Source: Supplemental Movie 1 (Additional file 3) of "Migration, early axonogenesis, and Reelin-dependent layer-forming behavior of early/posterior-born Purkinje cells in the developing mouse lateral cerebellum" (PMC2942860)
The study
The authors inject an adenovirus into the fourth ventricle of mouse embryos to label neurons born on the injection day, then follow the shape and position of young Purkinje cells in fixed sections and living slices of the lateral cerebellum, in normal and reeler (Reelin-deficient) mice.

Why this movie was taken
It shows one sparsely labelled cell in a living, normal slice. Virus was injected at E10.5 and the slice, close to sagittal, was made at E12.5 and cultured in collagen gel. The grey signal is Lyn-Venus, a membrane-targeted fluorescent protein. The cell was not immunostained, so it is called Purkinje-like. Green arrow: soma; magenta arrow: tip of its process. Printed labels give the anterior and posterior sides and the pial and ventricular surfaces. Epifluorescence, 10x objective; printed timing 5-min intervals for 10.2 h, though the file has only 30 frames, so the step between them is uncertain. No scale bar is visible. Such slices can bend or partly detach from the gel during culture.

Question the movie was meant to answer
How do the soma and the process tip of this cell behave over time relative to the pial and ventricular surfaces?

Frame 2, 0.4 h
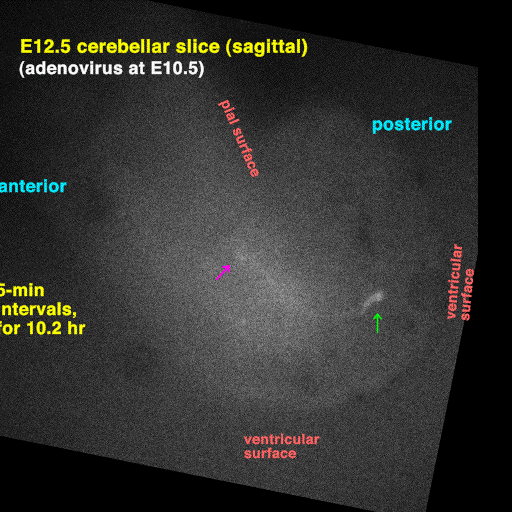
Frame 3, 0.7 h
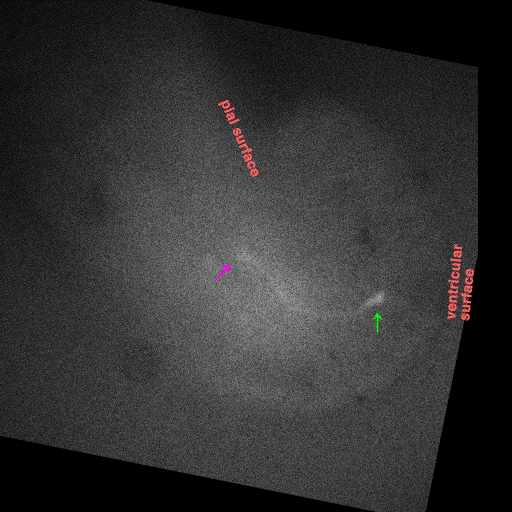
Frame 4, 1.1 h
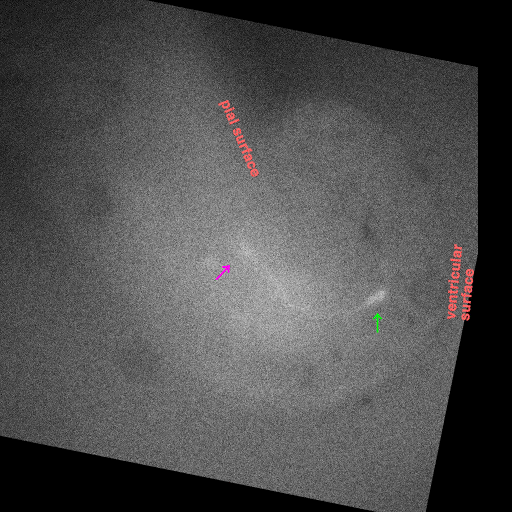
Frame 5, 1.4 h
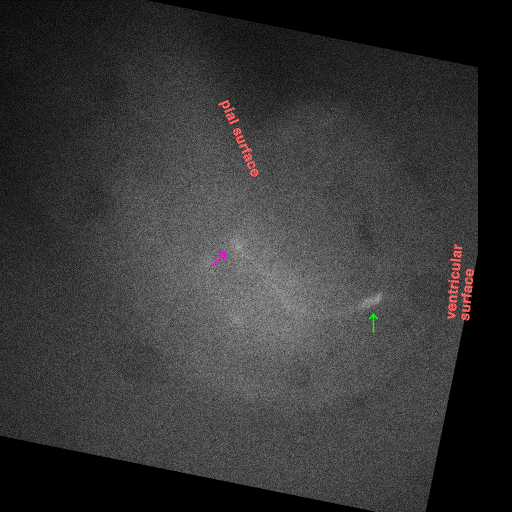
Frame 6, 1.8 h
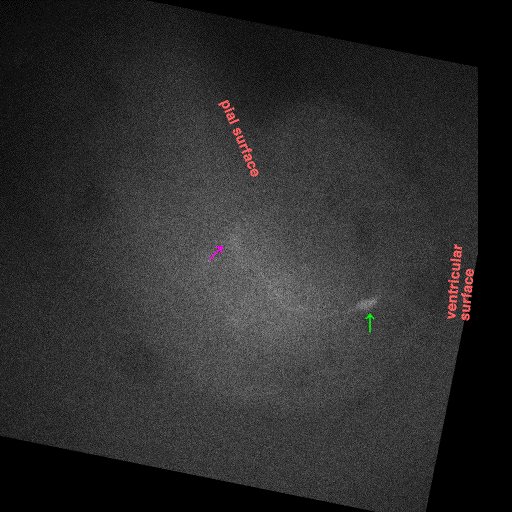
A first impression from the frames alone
The soma gains ground in one burst while the tip gains steadily, so the two ends run on different clocks. Frames show, judged by eye against the hand-placed surface labels: the soma's lead over the posterior ventricular label hardly changes up to 2.5 h. It grows by roughly three quarters between 2.5 and 5.6 h and is nearly flat afterwards. The tip's lead over the pial label builds gradually through the whole movie, including before the burst and during the soma's pause. Tip-to-soma distance dips around 5.6-6.3 h and later recovers. Inference: tip growth and somal movement are not simply coupled. The burst shortens the process and steady tip growth restores its length. This also suggests that most forward gain was over by about 5.6-6 h, and that what follows is mainly the rear gathering in.

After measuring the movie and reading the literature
Cell body and tip surge forward together
In the one young Purkinje-like cell filmed moving its cell body, the cell body does surge and slow, but once tissue movement is subtracted the process tip surges in the same hour and a half, so this cell gives no evidence that the two ends run on separate clocks.

A migrating young neuron extends a process and moves its cell body into it. The first reader proposed that in this Purkinje-like cell the soma moves in one burst while the tip grows steadily. What would be needed most, a second cell with a moving soma, depth information and a myosin II test, is not in these files, so what follows is about one cell.

The soma burst is real. Against the ventricular label and a dark tissue spot, the soma gains about 30 px in frames 12-16. Fits to eight tissue landmarks give 30 px, with left-out landmarks moving at most 6.4 px, and all 219 landmark subsets give 27-34 px. The authors plotted this pause, rise and plateau in Figure 4D.

The sharp stop at 5.6 h is partly a labelling effect. The soma is two-lobed at frames 16-20, and the arrow moves to the leading lobe. The front stops, but by frame 22 the rear gains 19 px and the centroid 13 px, in line with the paper's plateau at 7.5 h. The reader's idea that the rear gathers in late is right.

The steady tip is not supported. After tissue motion is removed, the tip gains 28-29 px in the same four frames, with an arrow-guided and an arrow-free tracker and in every subset (17-34 px). This is the outcome the reader said would refute the idea. The hand-placed pial label moves in jumps and can hide it.

Some results go the other way. The trackers disagree before the burst: one sees the tip gain 25 px and then pause, the other a gradual 7 and 7 px, so neither a tip-first phase nor a tip pause is claimed. The soma's early 9 px gain is within landmark error. A straight line fits the tip well, though it fits the soma equally well. In movie 2 and in Additional file 4B, tips advance while somata stay put. So in 2 of 3 tip-extending cells the soma is still: the ends can act separately, as the paper already shows, and no general coupling is claimed. Left-over bending at the tip's depth is not excluded in this partly detached slice.

The length dip shrinks from about 20% by arrows to about 6% by centroid and is absent from Figure 4D.

Verdict: burst real and already plotted; separate clocks not supported in this cell; ordinary saltatory migration is the likeliest account, with its mechanism untested.

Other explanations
1. Separate clocks, burst soma and steady tip (first reader), about 12%. For: tip can advance with a static soma in 2 of 2 other cells; the backward tracker shows a gradual tip before the burst (+7, +7 px); a line explains 90% of tip variance. Against: the tip rate also jumps in f12-16 with both trackers and all subsets, which meets the stated refutation.
2. Shared surge is left-over slice bending, about 13%. For: the slice partly detached and the tissue moves fast then; landmark depth is unknown; the nearest spot moves 6.4 px when left out. Against: 17-34 px for the tip in every subset.
3. Annotation effect: stepwise labels and the arrow's lobe switch. Explains the sharp stop and the deeper length dip, not the burst found by pixel tracking.
4. Tip identity switch at f13-15, about 5%. The tip is dim there, but the process is seen running on to the new tip.

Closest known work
PMC2942860 (source, opened): same cell, soma pause, burst and plateau plotted, constant length; tips advancing without soma movement in two other cells. Left as new: only that this cell's tip also surges in f12-16 after tissue correction, and its brief two-lobed soma.
PMC7490296 (opened passages): review; saltatory repetition of process extension and somal translocation. Not Purkinje cells.
PMC11790904 (opened passages): process extension triggers somal translocation through membrane tension in olfactory interneurons. Same two steps; here mechanism is untested and the extension-first order is not established.
PMC2131750 (opened passages): in motor neurons somal migration and axon extension often occur together and are uncoupled on arrival. Different cells.
PMC12539252 (opened passages): Purkinje migration by plasmid labelling; passages read show no live kinetics.

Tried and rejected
A forward tip tracker without arrow guidance lost the tip after f13; replaced by guided and backward trackers. The object it kept following sits still in tissue coordinates but is not distinct from noise in the crops. D1 was dropped after f24 as it fades. My first movie 2 soma track lay on the edge of its search box and was redone. My earlier account of an established tip-first phase and tip pause was dropped because the backward tracker does not show it. Linear-fit R2 was tried as a test of steadiness and rejected: it cannot tell soma (0.92) from tip (0.90).

